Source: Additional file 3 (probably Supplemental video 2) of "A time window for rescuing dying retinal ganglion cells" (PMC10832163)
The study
The authors expose cultured primary retinal ganglion cells, purified from postnatal day 7 rat pups, to ethanol (5% vol/vol) as a cell death trigger. They follow single living cells by spinning disk microscopy, and in other experiments wash the ethanol away to test whether cells recover.

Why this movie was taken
It belongs to the description of phosphatidylserine (PS) exposure at the cell surface. Annexin A5-FITC (green), present in the medium throughout, binds PS on the outer side of the plasma membrane. Single panel; each frame is a maximum projection of 10 planes 1 µm apart, taken every 10 min. The printed clock (h:min) runs from 00:00 to 06:00. No scale bar is visible. The file has no descriptive caption; that this is an ethanol-treated field, and which supplemental video it is, are inferred from the text, file order and frames.

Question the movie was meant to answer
Does annexin A5 staining change on the cell body and neurites during ethanol treatment, and if so when, where and in what spatial pattern?

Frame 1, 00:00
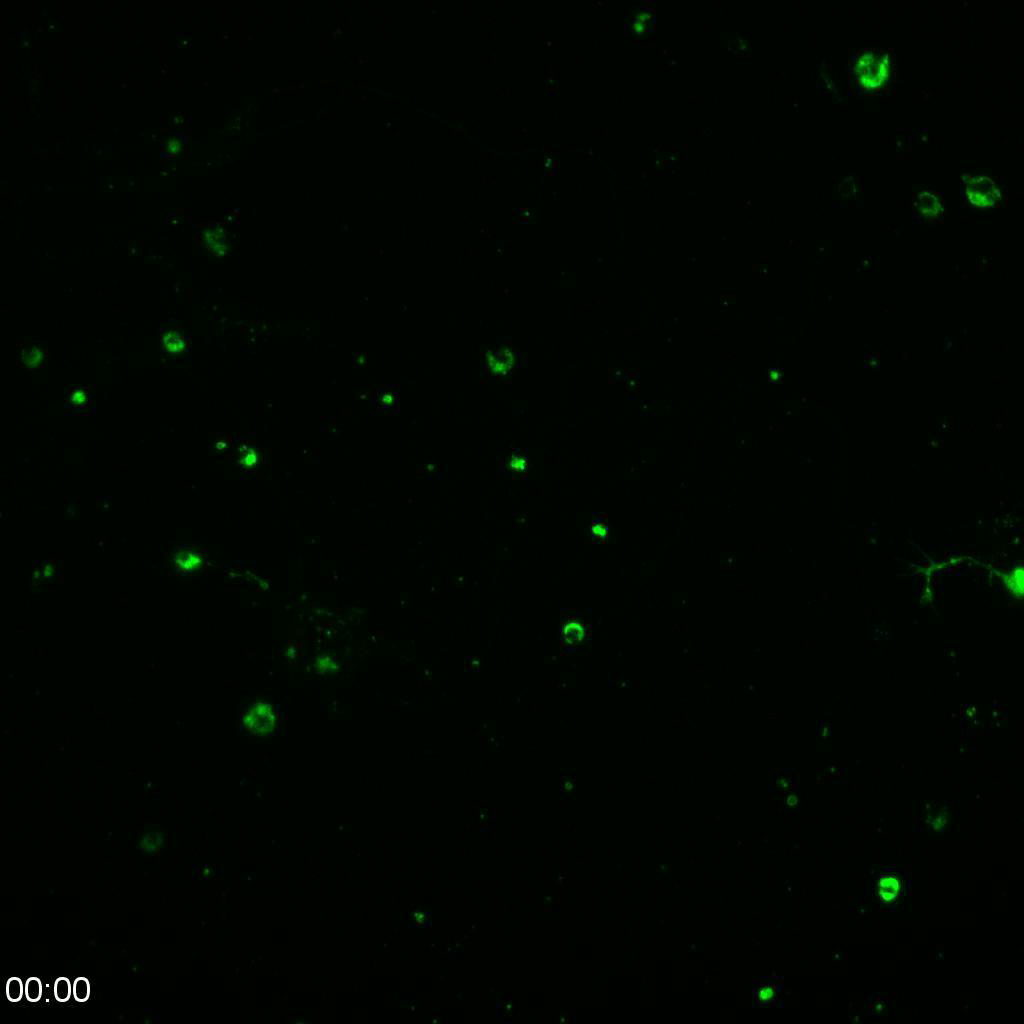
Healthy retinal ganglion cells keep phosphatidylserine (PS) on the cytoplasmic side of the plasma membrane: ATP-driven flippases pull it inward, while scramblases that would let it cross freely stay shut. Calcium can open some scramblases and caspases can activate others, and flippases can fail, so PS at the surface reports a cell under severe stress or dying, though in other cells exposure can be reversible. Annexin A5 binds exposed PS when calcium is present. It is too large to cross an intact membrane, but in a ruptured cell it can also reach the inner leaflet. The experiment asks when and where ethanol breaks this asymmetry on somata and neurites.

At the start, most of the field binds little annexin, so intact neurons would be nearly invisible here, and faint long threads are probably their neurites. A scattered minority is already positive. Small round bodies carry annexin as rings, crescents or patches, as expected for surface membrane, and are probably cells or fragments that died during purification or culture. One neuron at the field's edge is strongly labelled on its soma and along a branched neurite, so its PS is already accessible. Another positive body lies near a broken, beaded trail, perhaps a degenerating neurite. These form the baseline against which new exposure must be judged.

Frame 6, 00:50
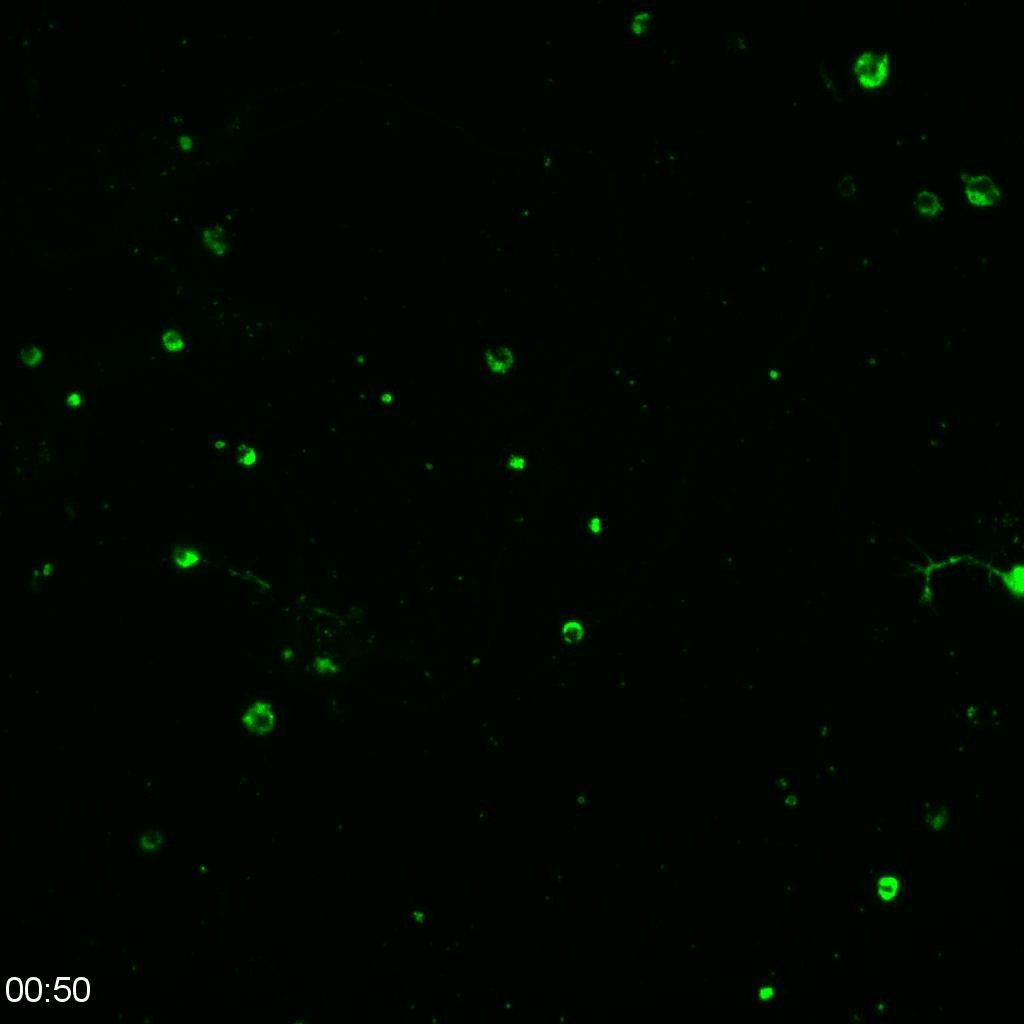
Almost all the neurons that began annexin-negative still keep their PS asymmetry after 50 minutes: no neurite and no whole soma has become labelled. The one exception is small. At the field's edge, on the side away from the labelled neuron, a loose patch of fine puncta has come up where there was none, first clear at 00:40 and still present at 00:50. It could be early, spotty exposure on an otherwise invisible cell or membrane debris collecting there. Probe supply cannot explain the silence elsewhere, because the positive bodies show that annexin and calcium are sufficient for binding. So in most cells flippases probably still keep pace and scramblases remain largely closed, although ethanol may already be disturbing membranes, calcium or mitochondria in ways this marker cannot report.

The cells that were already positive hold their rings, crescents and patches almost unchanged, and the labelled neuron at the edge keeps the same branches, which suggests its exposure was largely complete before the movie began. Annexin A5 assembles into two-dimensional lattices on negatively charged membrane when calcium is present [PMC9778525], which might help keep these patches fixed. A few small positive bodies drift or turn without spreading their label, so they are probably loosely attached remnants.

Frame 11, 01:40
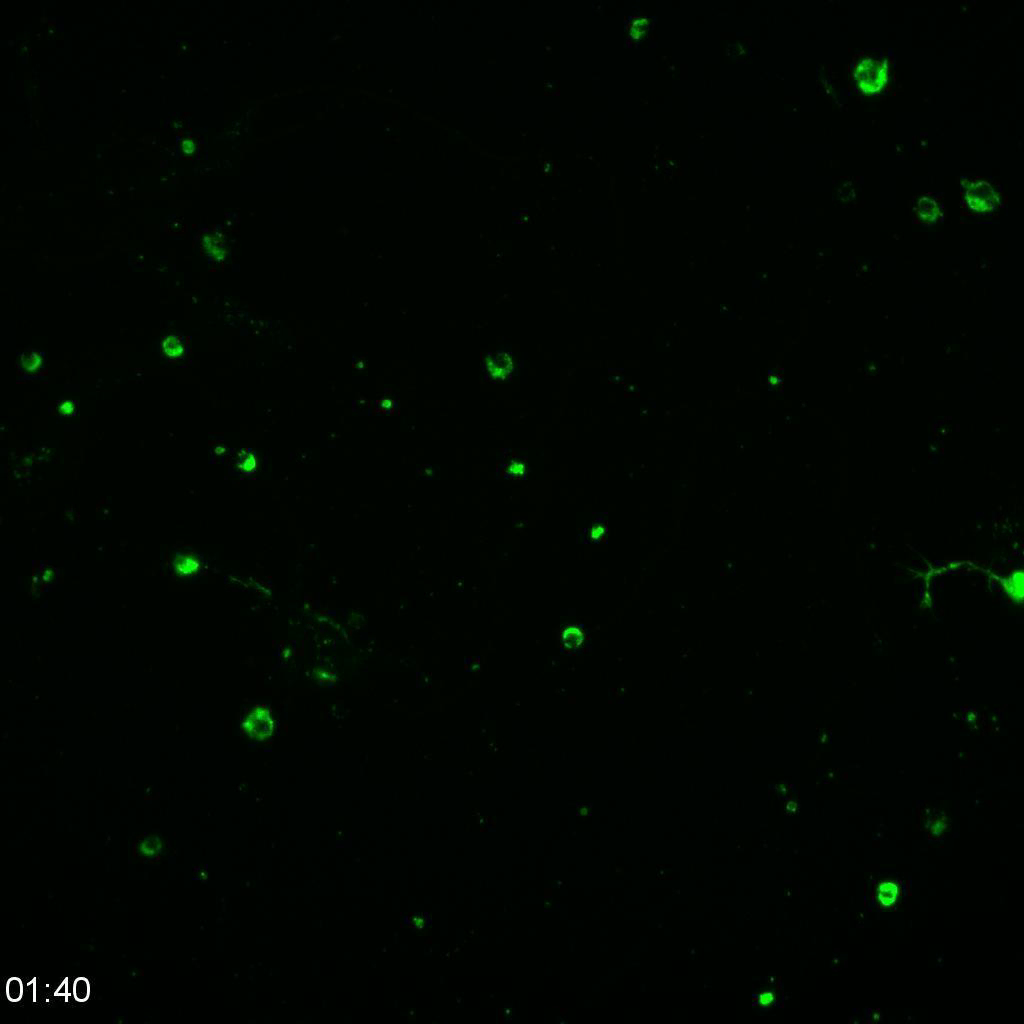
Neurites and whole somata that started annexin-negative still hold PS inside at 1 h 40 min, so under continuing ethanol the delay before extensive exposure is at least this long in these cells. That argues against ethanol simply scrambling the lipids on contact, and fits a slower route in which damage probably builds up until scramblases open, flippases fail or the membrane ruptures.

The punctate patch at the field's edge is the clearest local change: it has roughly doubled in area since 00:50, gaining spots in place while nearby specks and other patches stay steady. Slow, local exposure on one hidden cell would do this; so would a continuing build-up of debris, and no outline yet separates them. Along the broken trail the thread segments stand out somewhat more clearly and the adjoining positive clump narrows from a ragged patch to a streak. A slight focus shift could sharpen that too, so it is weak evidence for new exposure. The labelled neuron at the edge keeps its branches, and the older positive bodies keep their rings and crescents.

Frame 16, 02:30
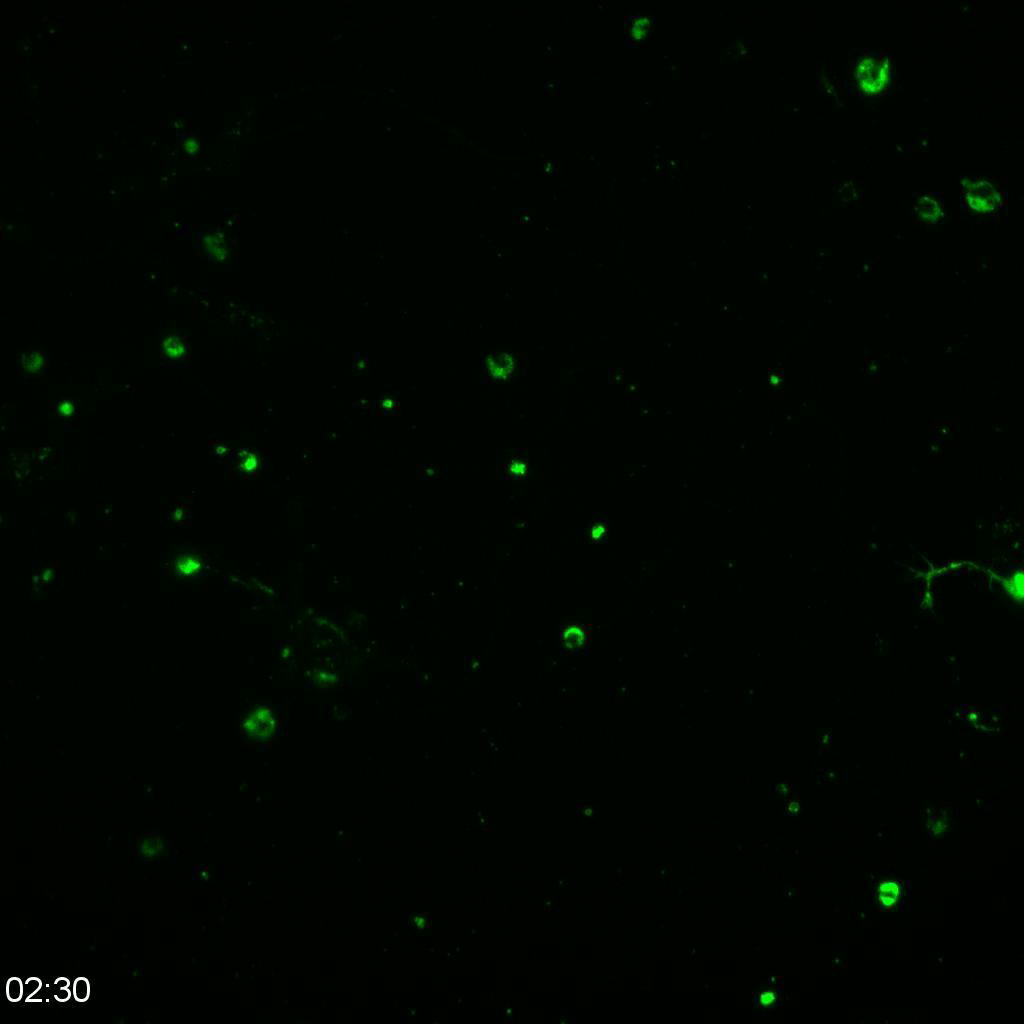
No long neurite or whole soma that started annexin-negative has yet become labelled at 2 h 30 min, so the long delay continues. The changes are small and local. Below the labelled neuron at the edge, a bright speck has gained a thin curved tail, absent at 02:10, present at 02:20 and still there at 02:30. The tail is less than half as long as a large soma is wide and arrives at full length within one interval. It could be exposure along the edge of a small hidden body, exposure on a short piece of neurite, or a strand of positive debris that has settled; spread to neighbouring membrane would favour exposure by a living cell.

The punctate patch at the other side of the field stops growing at about 02:10, so whatever began there has not gone on to fill an outline. A small positive body also appears abruptly near the soma-like body at the head of the broken trail, and stays. Its sudden arrival suits a drifting remnant better than a cell gradually exposing PS. The trail itself has not progressed, which weakens the earlier hint of remodelling. The edge neuron keeps its branches.

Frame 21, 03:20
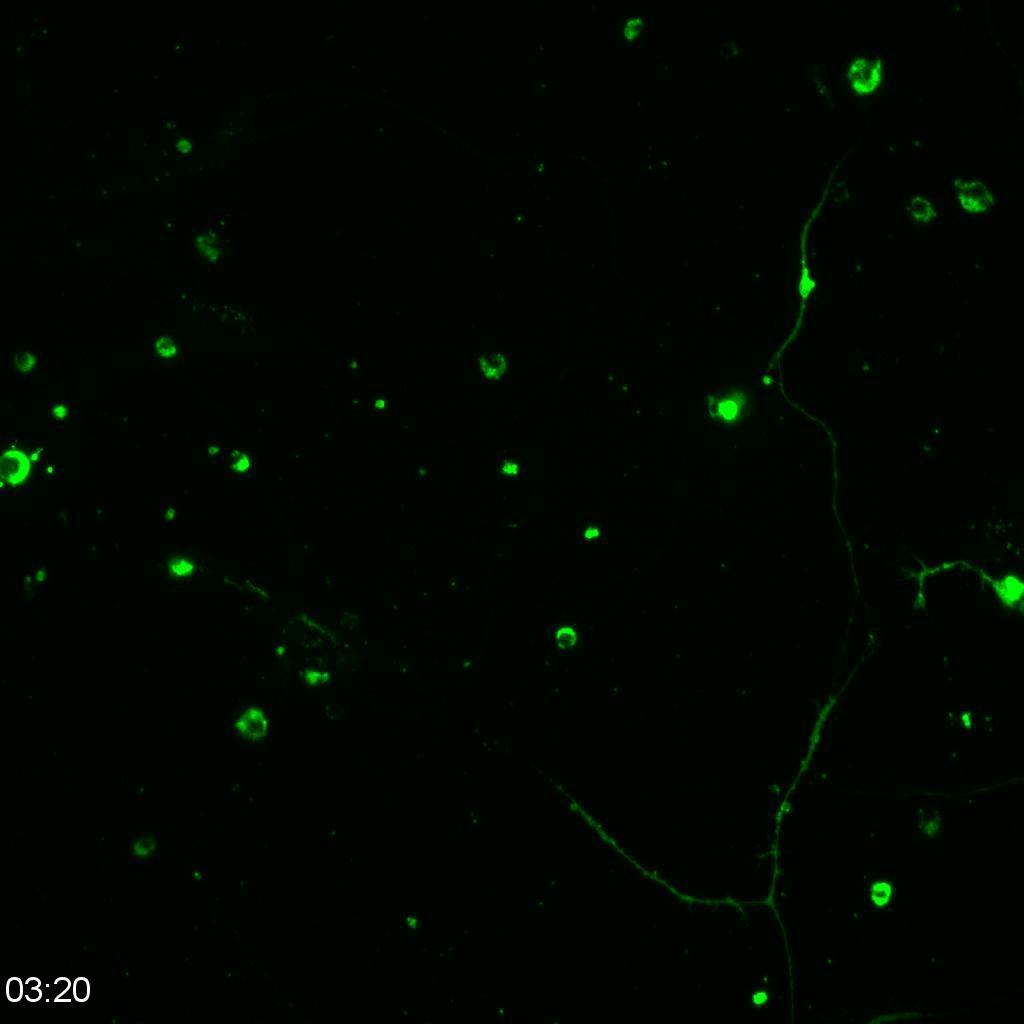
Intact-looking neurites are now losing PS asymmetry after nearly three hours of ethanol. A branched arbor starts to bind annexin faintly at 02:50, is positive along almost its whole length by 03:00 and strengthens in place through 03:20, so it fails nearly at once and not as a slow front. (The 02:40 image repeats 02:20, so onset lies between 02:30 and 02:50.) A separate neurite in another part of the field also binds a little at 02:50 and dims again, which could be partial reversal or a focus change.

By 03:10 a second process turns positive around a spindle-shaped swelling, followed by 03:20 by the thin branch leading from it toward the arbor. The swelling is about a third as long and a fifth as wide as a large soma in this field, so it is probably a varicosity, although a very small cell is possible. The delay followed by label building over tens of minutes fits scramblase opening or flippase failure, perhaps from calcium overload or ATP loss, although a membrane leak is not excluded.

At the site of the punctate patch a bright ring appears within one interval at 03:10 and then stays constant. A cell there may have exposed PS abruptly, but a strongly positive floating cluster enters in the same interval, so an arrival is also possible. The curved tail seen at 02:30 shortens into its speck, which enlarges, so it was not a neurite beginning to fill.

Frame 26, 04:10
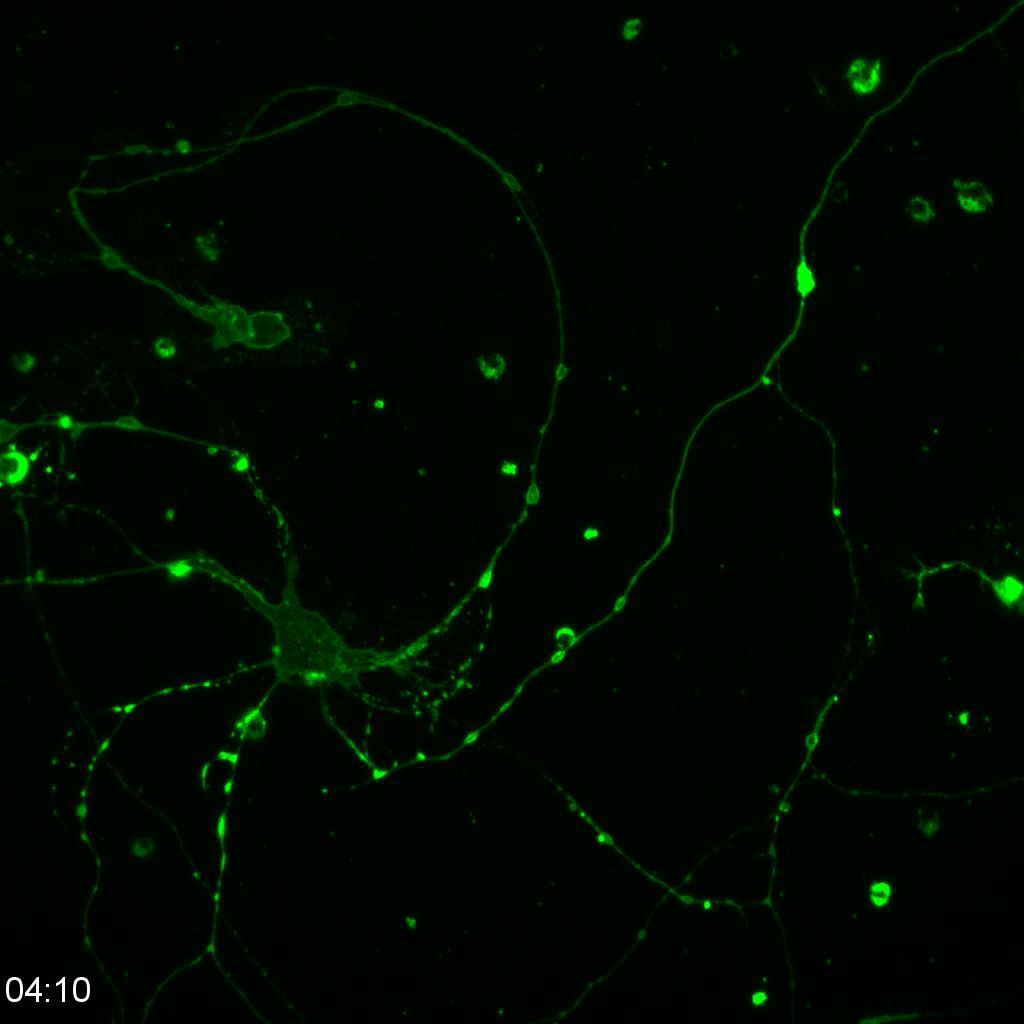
Phosphatidylserine exposure now sweeps along neurites to a large neuron whose soma turns positive after several of its processes. From the spindle-shaped swelling the label spreads both ways: outward to the field edge by 03:30, and inward past the node, stretch by stretch, to the large neuron's base by about 04:00, at roughly one and a half to two and a half soma widths per 10 minutes. In other rat ganglion-cell cultures, axon injury likewise launches a PS wave both proximally and distally [PMC8448818], so a local failure here may propagate, perhaps through calcium entry or ATP loss; graded vulnerability along each neurite could look similar.

A long looping neurite fills from its far end, where two rounded swellings sit: its outer half is positive at 03:50 and the half nearer the large neuron by 04:00. The swellings may be small cells or the swollen lobes of a growth cone. Neurites by the ring at the field's edge also light up from 03:40, and one extends its label toward the same soma by 04:10. The soma appears only between 04:00 and 04:10, though one process lights up along with it, so the order is not strict.

Many neurites are now beaded, as expected when the cytoskeleton fails or axons swell, and some beads show hollow rims, consistent with label on surface membrane. The older broken trail lies across this soma and its process, so it was probably debris or early patches on a then-invisible neuron, and not a separate degenerating neurite.

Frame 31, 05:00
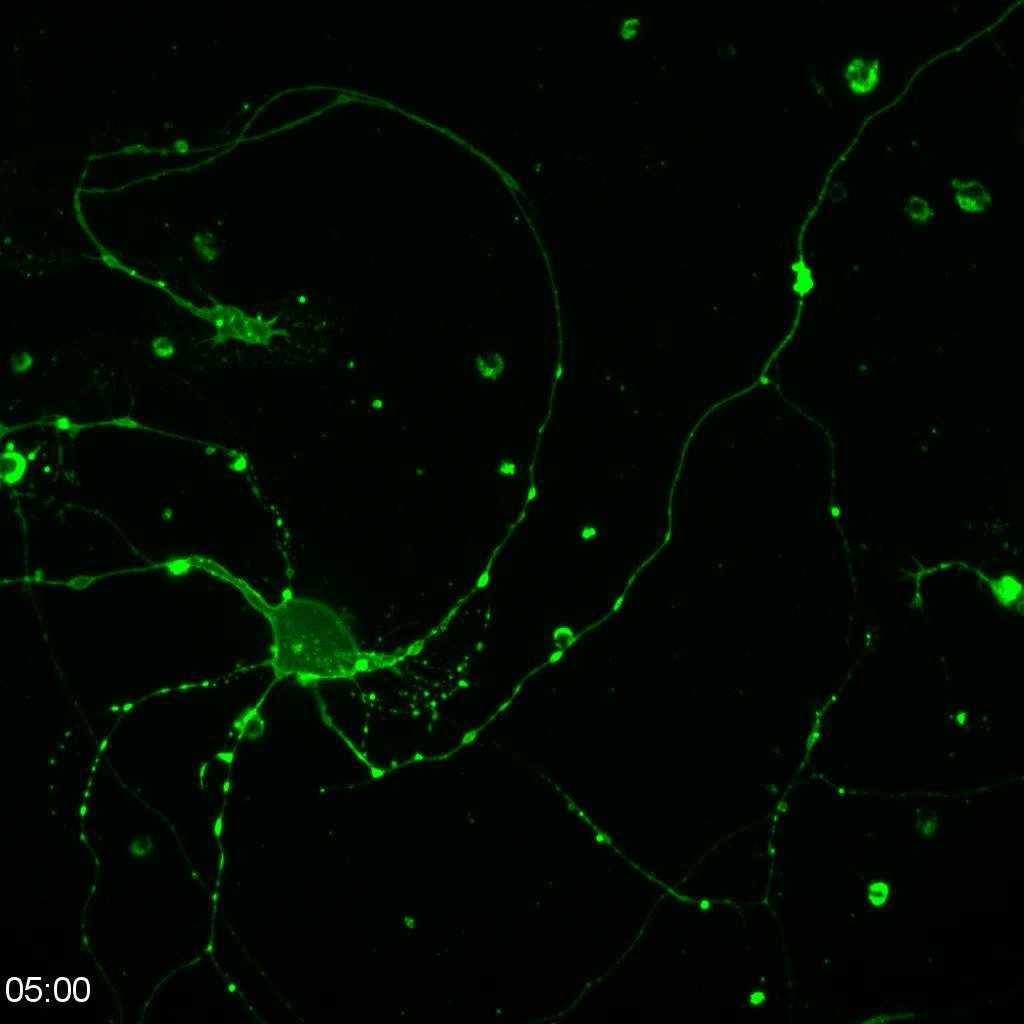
Phosphatidylserine exposure is now consolidating on cells already affected, and structural degeneration is following it; I see no clear spread to a new neuron. The large neuron's soma binds more annexin over the first 20 minutes, then changes little. Its contour rounds into a smooth dome, and the broad base of its upper process narrows to a bead, so the cytoskeleton is probably giving way, perhaps with some swelling. The label covers the whole soma with a brighter edge, as surface binding would, but a late leak to inner membranes cannot be excluded.

The paired rounded swellings at the end of the looping neurite shrink inward by about a fifth in area, leaving spiky projections that are probably retraction fibres still anchored to the substrate. A collapsing growth cone or rounding small cells would both do this. Several hollow swellings on the looping neurite collapse into compact beads, while the thin processes beside the large soma resolve into separate puncta, suggesting fragmentation. The spindle-shaped swelling becomes lobed, possibly by blebbing. Different compartments are therefore rounding, shrinking or fragmenting at different rates.

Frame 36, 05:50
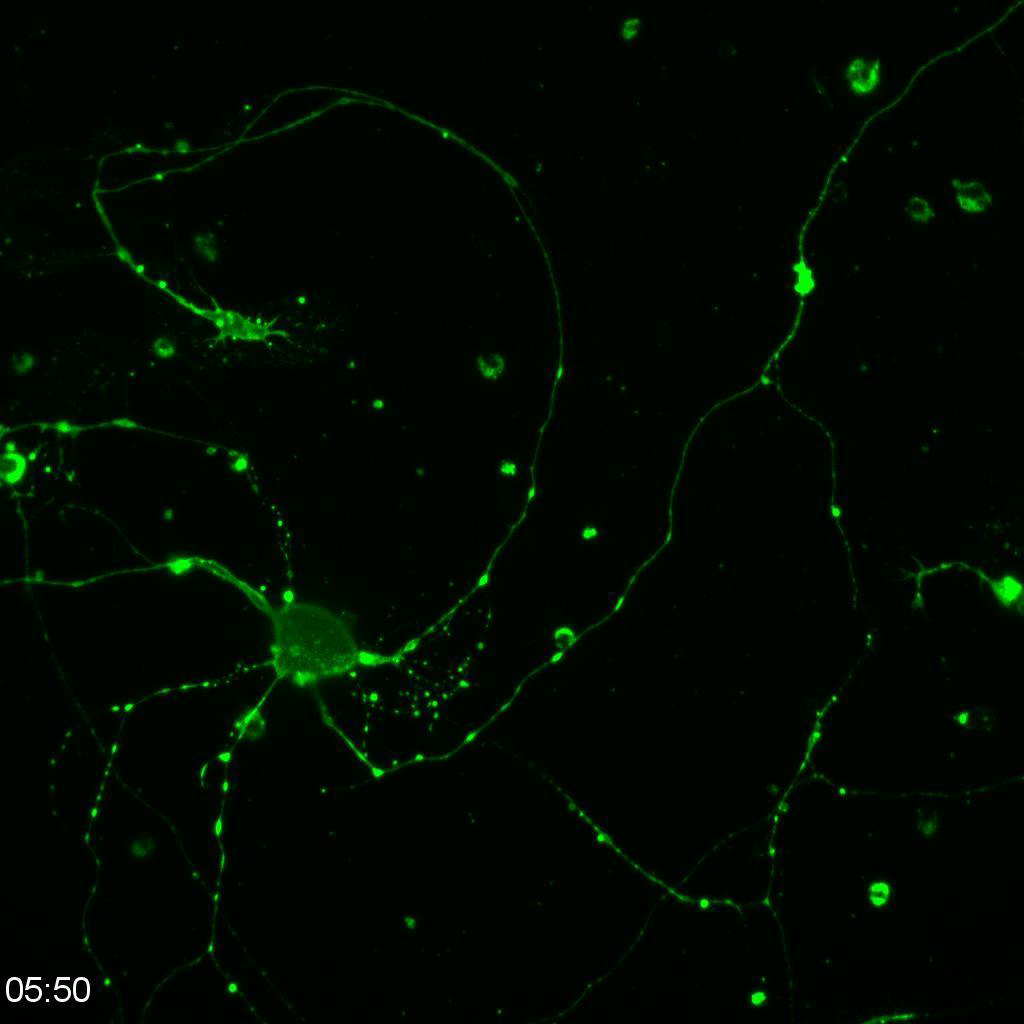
The dying neurons are now mainly losing neurite structure, while phosphatidylserine exposure persists on the large ones. The looping neurite draws gradually toward the inside of its bend, while a beaded process below the large neuron also shifts sideways. Both stay largely connected, so adhesions are probably letting go while residual tension or cytoskeletal collapse shortens them; a clean break should recoil faster.

Swellings keep resolving into compact beads. One hollow varicosity on the large neuron's process flattens by about 05:30, and new bright points form along the loop. Membrane and annexin are probably gathering there as the shaft between them thins, although blebs of ionophore-treated ganglion cells also carry more annexin signal than the axon beside them [PMC8448818]. A thin branch of the first-affected arbor becomes more clearly labelled, perhaps from continuing exposure.

One new site appears at 05:50. Beside the bright body below the edge neuron, a faint round outline comes up where only two specks had been visible, perhaps a small hidden cell or a bleb starting to expose PS. The large soma rounds further and a neighbouring process base narrows, but its annexin signal does not surge, so the frames give no clear sign of sudden rupture.

